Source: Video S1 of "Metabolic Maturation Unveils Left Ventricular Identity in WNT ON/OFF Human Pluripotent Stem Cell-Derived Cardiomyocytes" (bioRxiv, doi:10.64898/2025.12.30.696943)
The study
The authors turn human pluripotent stem cells into heart muscle cells in flat culture by switching WNT signalling on with CHIR99021 (CHIR, a GSK-3β inhibitor) for the first 24 h, then blocking it with IWP2 from day 3 to day 5. They test how CHIR dose affects the differentiation and which kinds of heart cell are made.

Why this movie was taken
It is one of three movies of day 14 cultures, each started with a different CHIR dose (6, 9 or 12 µM). This one is the 6 µM culture, most likely of the FN2.1 human iPSC line (the movie legend does not name the line). The image is greyscale transmitted light, with no fluorescent marker, in one panel inside a black border. The first and last frames look like different areas, so the file may join several fields; this is not stated. Frame interval, playback speed and scale are not given. Many frames are repeats.

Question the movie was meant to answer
What does the culture look like at day 14 with this CHIR dose, and is there any contractile movement in it, and if so where?

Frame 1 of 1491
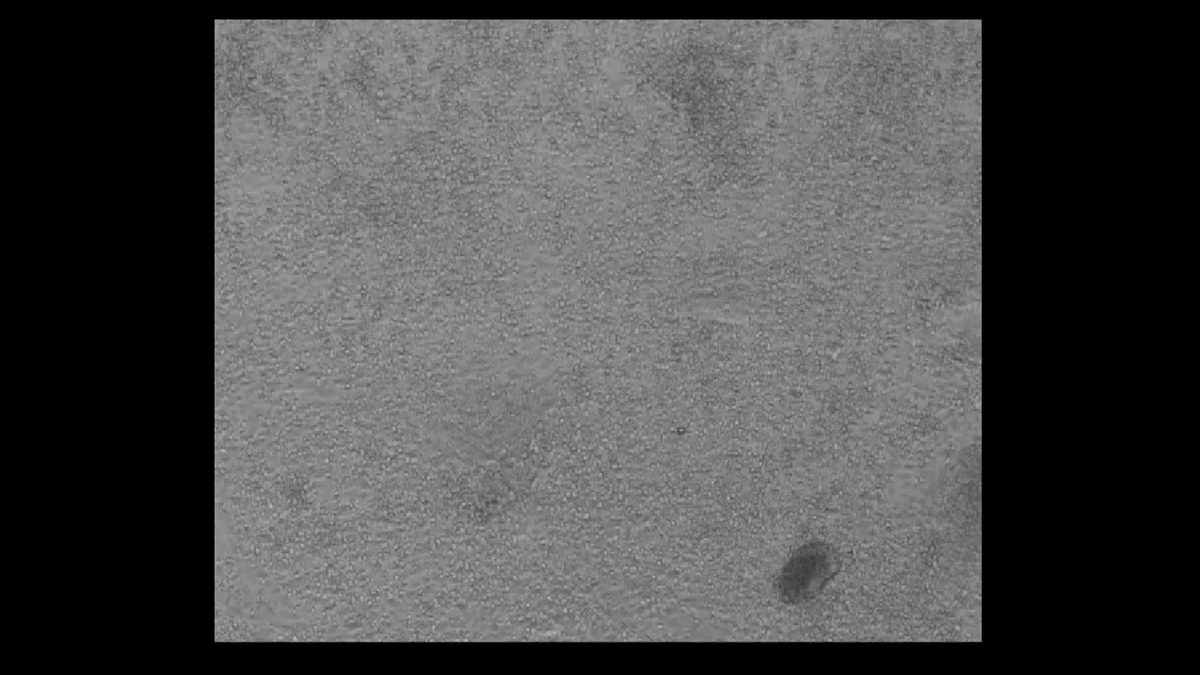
This is a human iPSC culture two weeks after it was pushed toward heart muscle. CHIR inhibits GSK-3β, so β-catenin escapes destruction and switches on WNT target genes that drive pluripotent cells into mesoderm. IWP2 then blocks Porcupine, stopping cells from secreting WNT ligands so that mesoderm can take a cardiac path. The CHIR dose sets the strength of that first signal, and in other work too little or too much of it costs cardiomyocytes or changes which mesoderm forms.

Where differentiation succeeds, cardiomyocytes usually beat by day 14: pacemaking membrane currents trigger calcium release, calcium lets myosin pull on actin in the sarcomeres, and gap junctions spread the beat through connected cells. With no marker here, rhythmic tissue movement is the main functional evidence available.

At this moment the cells form a crowded, nearly continuous layer, densely grained with small rounded bodies that are probably cells or loose dead cells on top. Darker patches suggest places where the layer is thicker and passes less light, and one compact, dense oval body is probably a multilayered cell aggregate. Neither feature identifies cardiomyocytes, since non-cardiac cells also pile up. A single frame cannot show beating, so contractility at 6 µM remains open.

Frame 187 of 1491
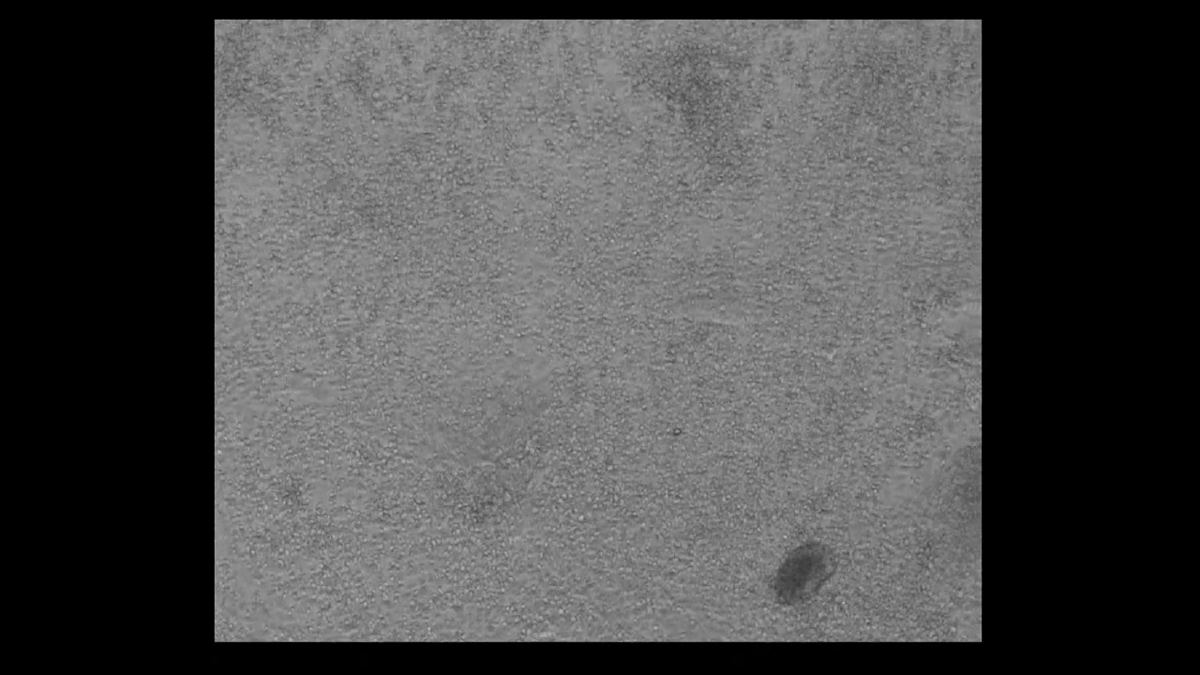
The culture shows no beat in this interval. The cell layer, its thicker patches and the dense aggregate hold their positions through most of it. About midway, the whole sheet creeps by less than a thousandth of the view's width and then drifts most of the way back, over about fifty frames. At the very end, the aggregate, the small dark body near it and patches far across the sheet all move together in one direction, by the same amount.

A contracting patch of cardiomyocytes would be expected to shorten toward itself, pulling nearby cells inward while more distant tissue moved less or was stretched. Here every part moves the same way and the aggregate keeps its shape, so movement of the dish or camera is the likelier cause of both shifts. The first does return, but slowly, once, and across the whole view, unlike a repeating local beat.

In the sister 9 and 12 µM cultures, patches of tissue visibly pull and release every 18 to 30 frames or so. If the movies play at similar speed, several such beats would have fitted into this interval, and none appears. Quiet tissue need not lack cardiomyocytes: they may be present but sparse, immature or not firing.

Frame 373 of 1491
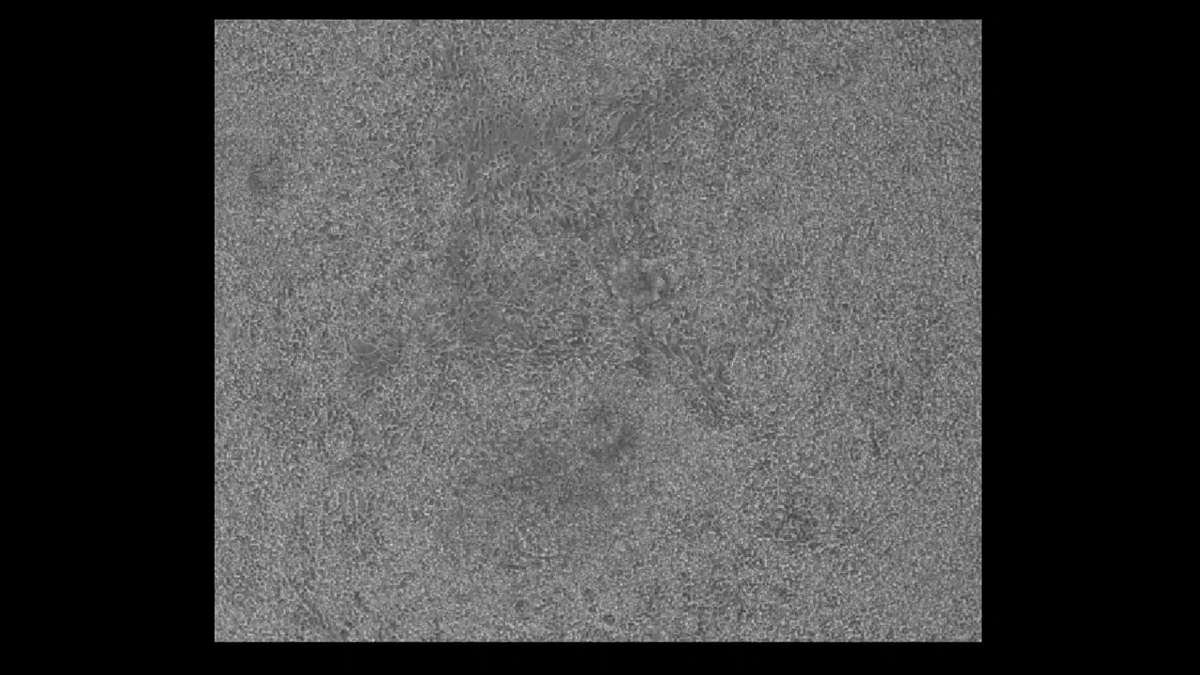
The culture now shows a different region, one where the cells are not all alike. Between crowded, grainy areas, cells lie as elongated bodies in roughly parallel streaks that border smoother, flatter patches. Cells usually align this way when they pull on shared matrix and on each other, so the streaks are probably cardiomyocyte strands or stromal, fibroblast-like cells; both arise from mesoderm and shape alone cannot separate them. A few small rounded mounds are probably local pile-ups of cells.

The earlier aggregate slid across the view without changing shape before this region came in, which strengthens the reading that the previous shared shift was dish or camera movement rather than contraction.

Once the view settles, the streaks and mounds keep their spacing, and the passing change in their texture fits refocusing, since it affects the whole sheet at once. No local shortening and relaxation is evident here, though brief or weak beats could still be missed.

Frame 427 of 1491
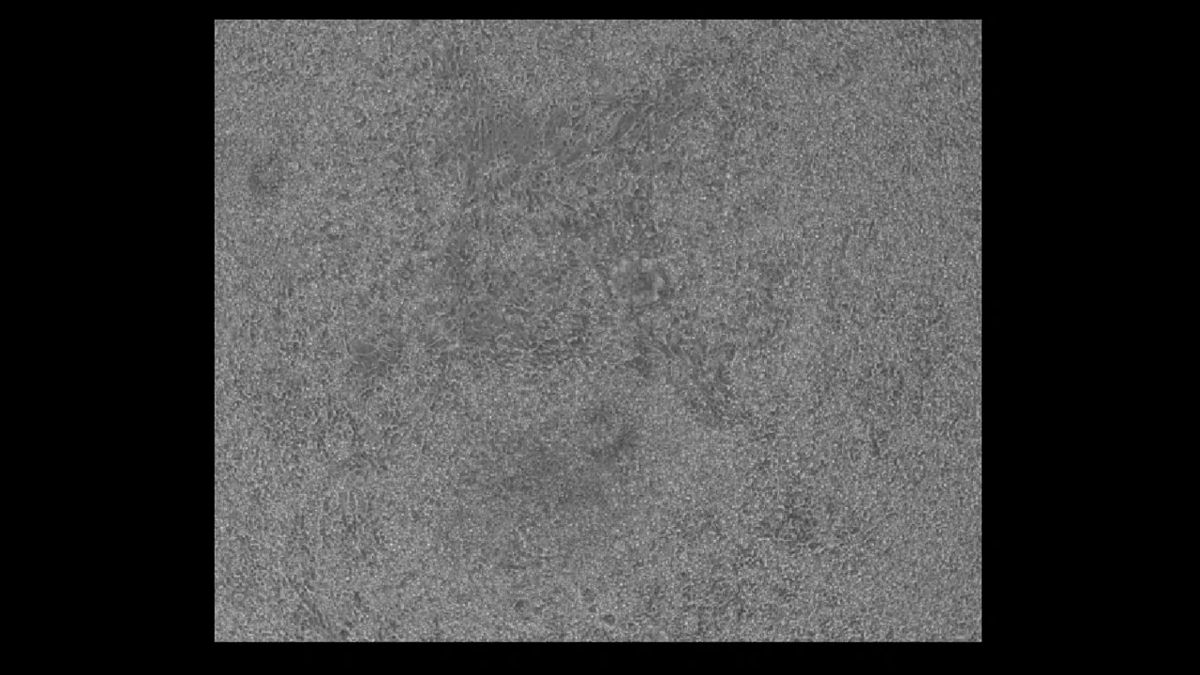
The culture stays mechanically quiet across this region. The mounds, the ring-like cluster near the centre and the aligned strands keep their places and spacing, with no patch shortening and relaxing. The cell texture softens early in the interval and then stays that way across the whole sheet, which fits a change of focus rather than contraction.

In this focal plane, fine processes or elongated cells fan out around a small mound beside the smooth patches. Cells often line up like this when a cluster pulls steadily on its neighbours through actomyosin and shared matrix, so the mound is probably a local anchor of tension. Such steady pull is not a heartbeat, and stromal cells can produce it as well as cardiomyocytes.

The quiet here weakens the case for a strongly coupled, beating sheet in this area. It does not exclude slow, weak or isolated beating, because the real time covered is unknown.

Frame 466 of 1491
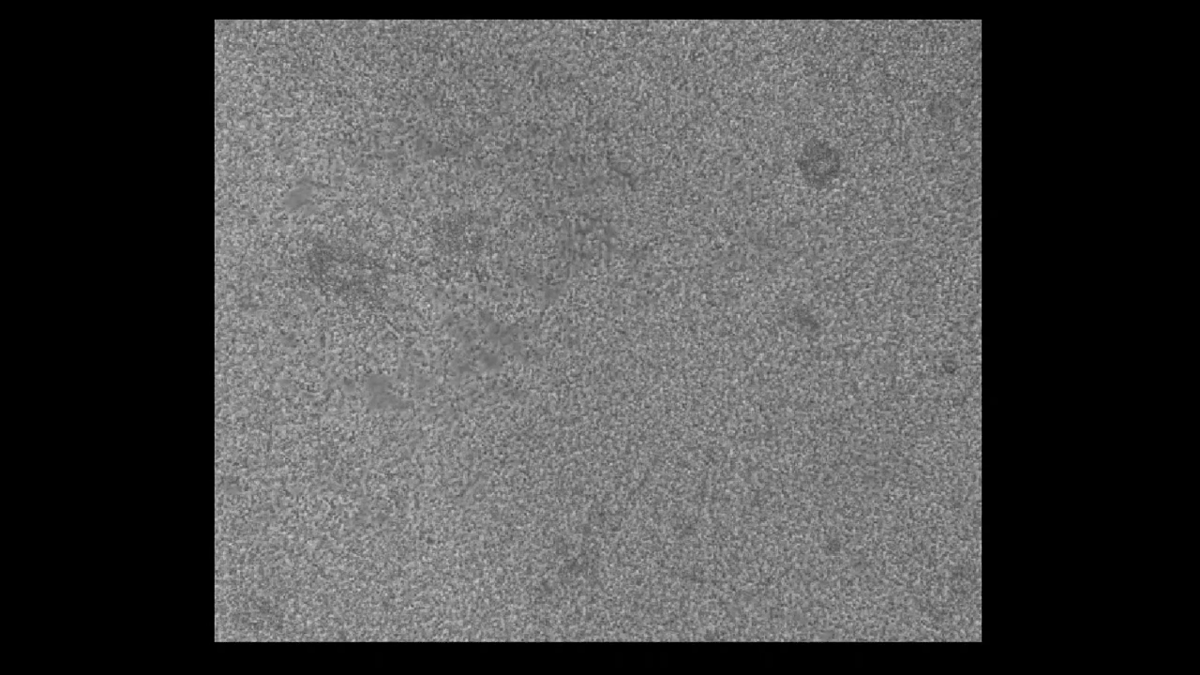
The culture shows a third region, where the sheet is more uniform than the streaked one before it. Most cells form a fine, evenly packed mosaic without long parallel strands, so this area has probably built up less directional tension. A few smooth patches interrupt it, perhaps flatter, well-spread cells, and a few compact round clusters are probably small multilayered knots. Such patchiness is plausible under one CHIR dose because, in other work, local cell density and secreted signals also shape each cell's response to WNT activation. This texture alone cannot tell cardiomyocytes from epithelial-like or stromal cells.

As the region came into view, its clusters and patches moved together by similar amounts, which is dish or camera travel, not contraction. Once the view settles, they hold their positions and shapes, with no local shortening and recoil. The quiet now extends to another area, suggesting that strong, coordinated beating is not widespread in the regions sampled so far, although brief or weak beats could still be missed.

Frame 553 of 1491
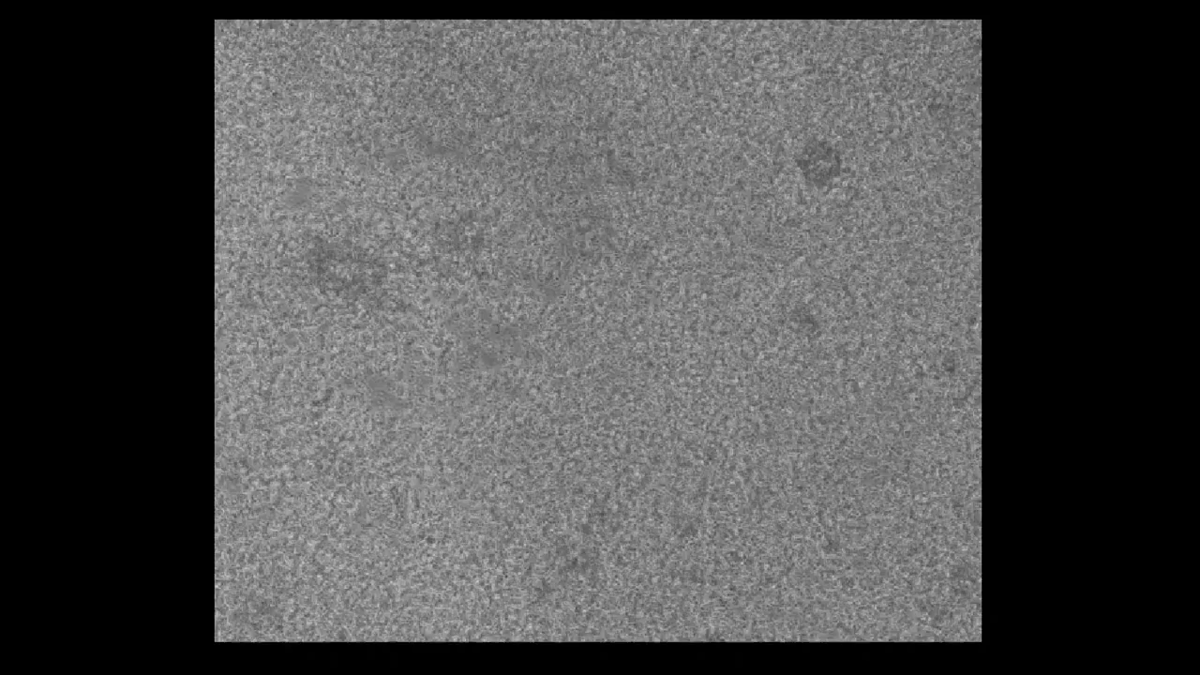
The third region stays mechanically still. The compact cluster, the darker thickened patch and the smooth patches keep their positions and spacing throughout, and none shortens and springs back. Any cardiomyocytes here are therefore not producing a visible coordinated beat: they may be too few, too immature or electrically quiet, or non-cardiac cells may make up most of the sheet.

The only clear change comes at the very end, when the cell mosaic coarsens everywhere at once and the sheet shifts by a hair as a whole. The smooth patches and a fine fibre-like line beside the thickened patch fade, while the compact cluster stays distinct and grainy. So abrupt a change across all the tissue is probably motion blur from the dish starting to move, or a touch of refocusing, and not contraction. It therefore cannot tell us how deep these structures lie. The cluster's compact outline still suits a multilayered knot and the smooth patches may be thin, spread cells, but neither reading is strengthened here. Very weak beating remains possible.

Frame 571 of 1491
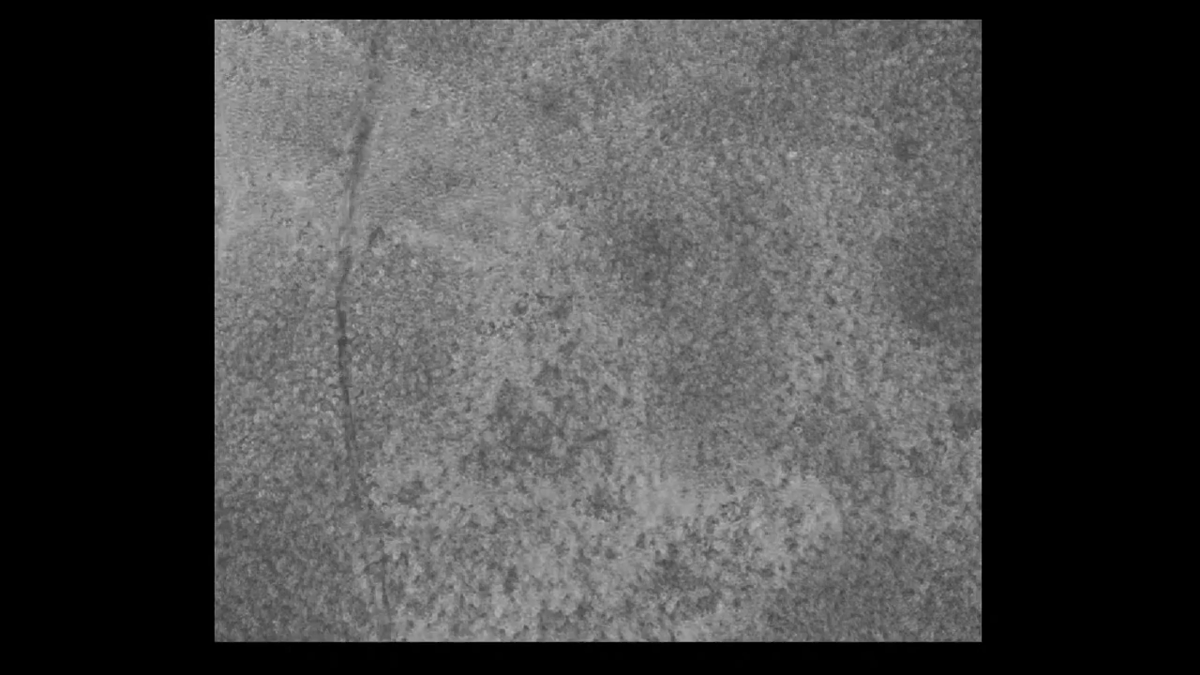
The culture now shows a fourth region, and here the cells have built a much more uneven layer than the fine mosaic before it. Broad, darker patches are probably thicker, multilayered tissue, while a smoother patch and paler, loosely grainy areas are probably thinner or less densely packed.

A long, narrow cord runs between these areas, broadening at one end toward a darker patch. Cells and matrix under sustained actomyosin tension can draw a sheet into such a cable or fold, so the cord may mark a line of tension or a seam between tissues of different thickness. Cardiomyocytes or stromal cells could form it, though a scratch or fibre in the dish is not excluded.

The cord and patches travelled together into view and then shifted slightly as one, so this is dish or camera movement, not contraction. The view has only just settled, so whether the cord or thick patches beat is still untested.

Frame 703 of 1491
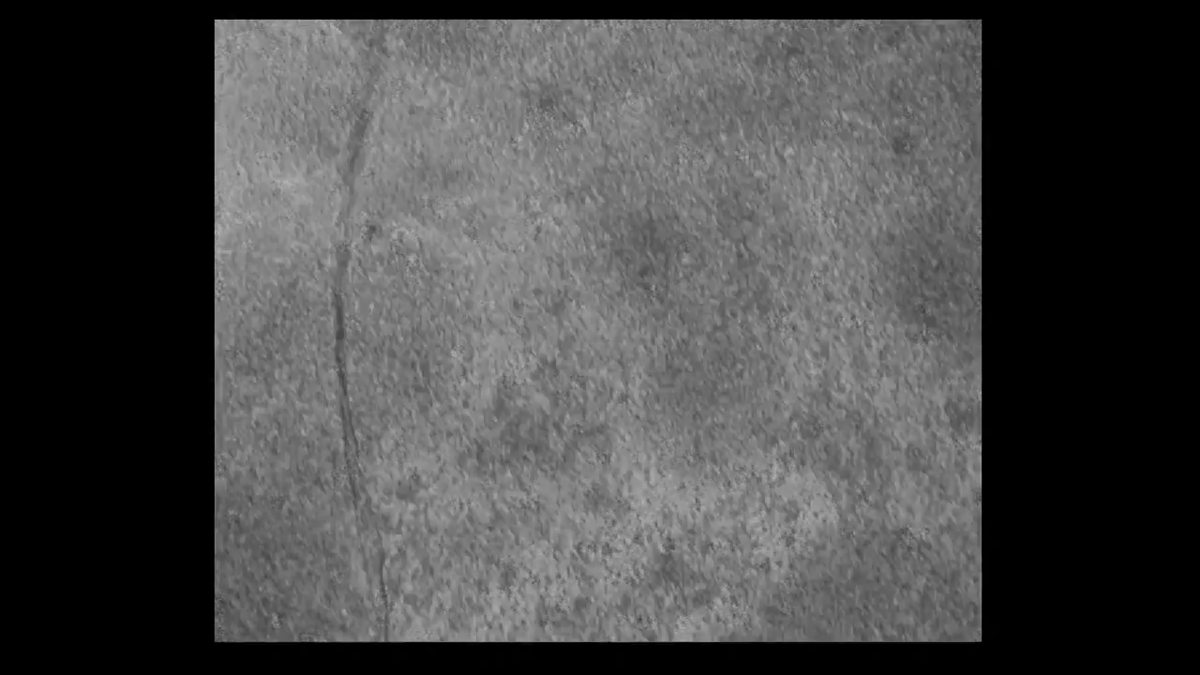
The fourth region also shows no beat: the cord neither shortens nor bows, and the thick dark patches keep their outlines and spacing instead of drawing in and springing back. This tests the cord left open earlier. If it is a tension cable, it is held by steady pull rather than rhythmic contraction, or it is not contractile at all.

Partway through, the cell grain becomes finer everywhere while the cord's lower stretch resolves into a thinner, sharper line, which fits refocusing. The cord therefore probably lies at a different depth from the grainy cell tops, as a fold, a matrix strand or a scratch could.

At the end, the cells look drawn out in one direction across the whole region. Cells cannot realign this fast and this uniformly, so this is probably motion smear or compression, not contraction or new alignment. Cardiomyocytes that are weakly beating, immature or electrically silent remain possible.

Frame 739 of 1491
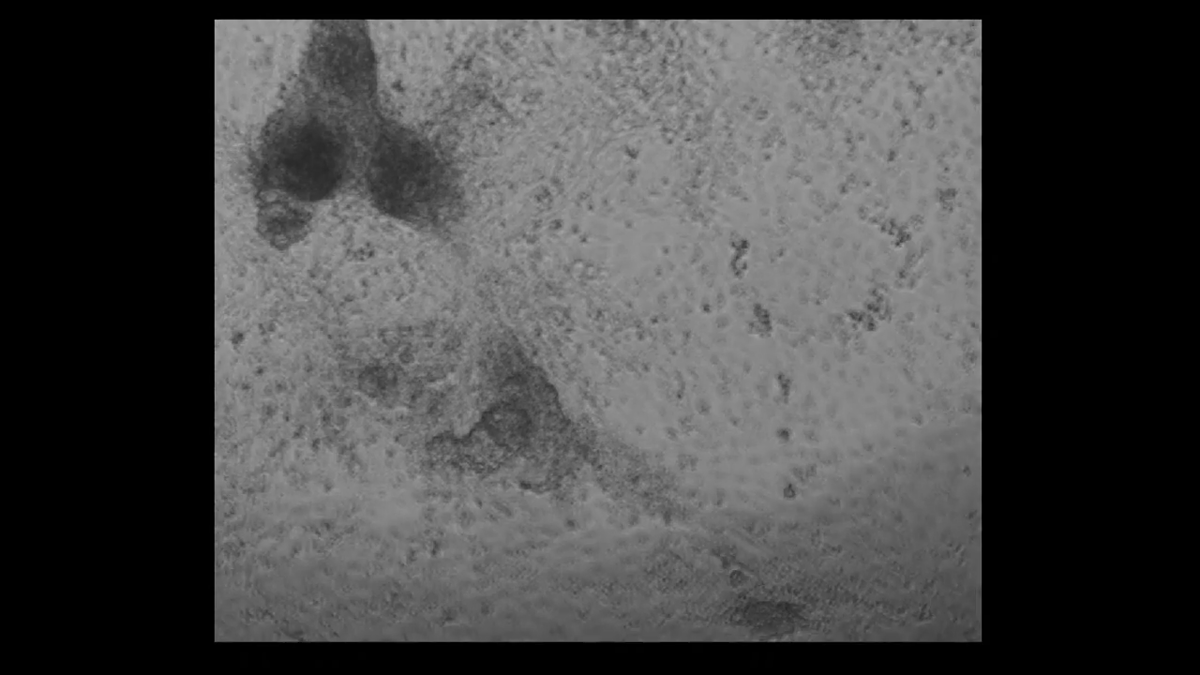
The culture now shows a fifth region, where cells have gathered into dense three-dimensional masses above a much thinner, sparser layer. Three dark lobes join into one body, and a faint strand links it to a ragged, triangular thickening. Cadherin adhesion and actomyosin pull probably condensed the cells this way, with the strand carrying steady tension between two anchors. In other cardiac cultures, cardiomyocytes often collect in such ridges and clusters, so this is a better place to look for beating than the flat sheets, though stromal cells also condense. The small rounded clumps scattered over the thin layer are probably dead or loosely attached cells.

During a settled stretch, the visible lobe and the triangular thickening kept their shapes and spacing, with no shortening or recoil. The large displacements before and after carried all landmarks together, as stage travel would. The other two lobes have only just come into view, so their contractility is untested.

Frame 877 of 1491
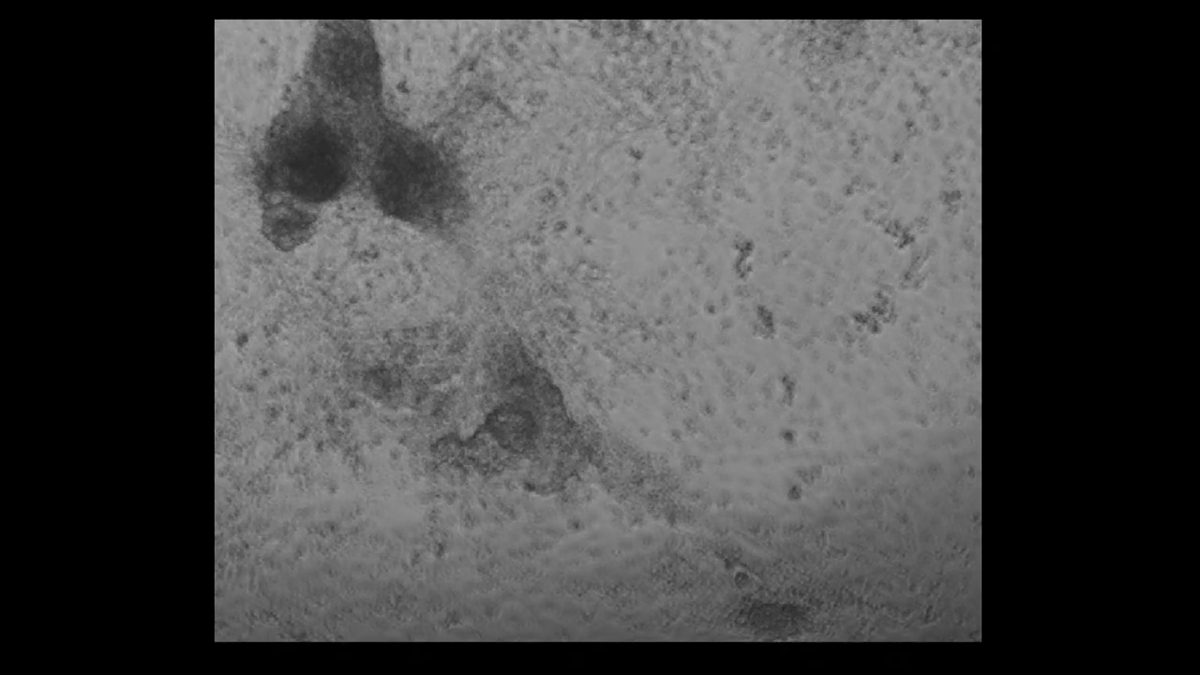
The dense masses, the likeliest place for beating so far, also stay mechanically quiet. The two lobes left untested earlier keep their outlines, the gap between them and their distance from the triangular thickening, and the strand between these masses does not visibly tighten. Gap-junction-coupled cardiomyocytes firing together here would be expected to draw in a lobe and tug the thin layer beside it. These masses therefore probably hold steady adhesive and actomyosin tension, with too few active cardiomyocytes, or too little synchrony, to move such thick tissue.

For most of the interval, the focal plane resolves grainy lobe margins and rounded, ring-edged bodies on the small appendage and in the triangular thickening. These could be compact cell knots or fluid-filled epithelial cysts; without a marker, their identity stays open.

At the end, cell detail softens and all the tissue shifts slightly together, including the distant loose clumps, which fits refocusing and dish or camera movement. Brief or very weak twitches could still be missed.

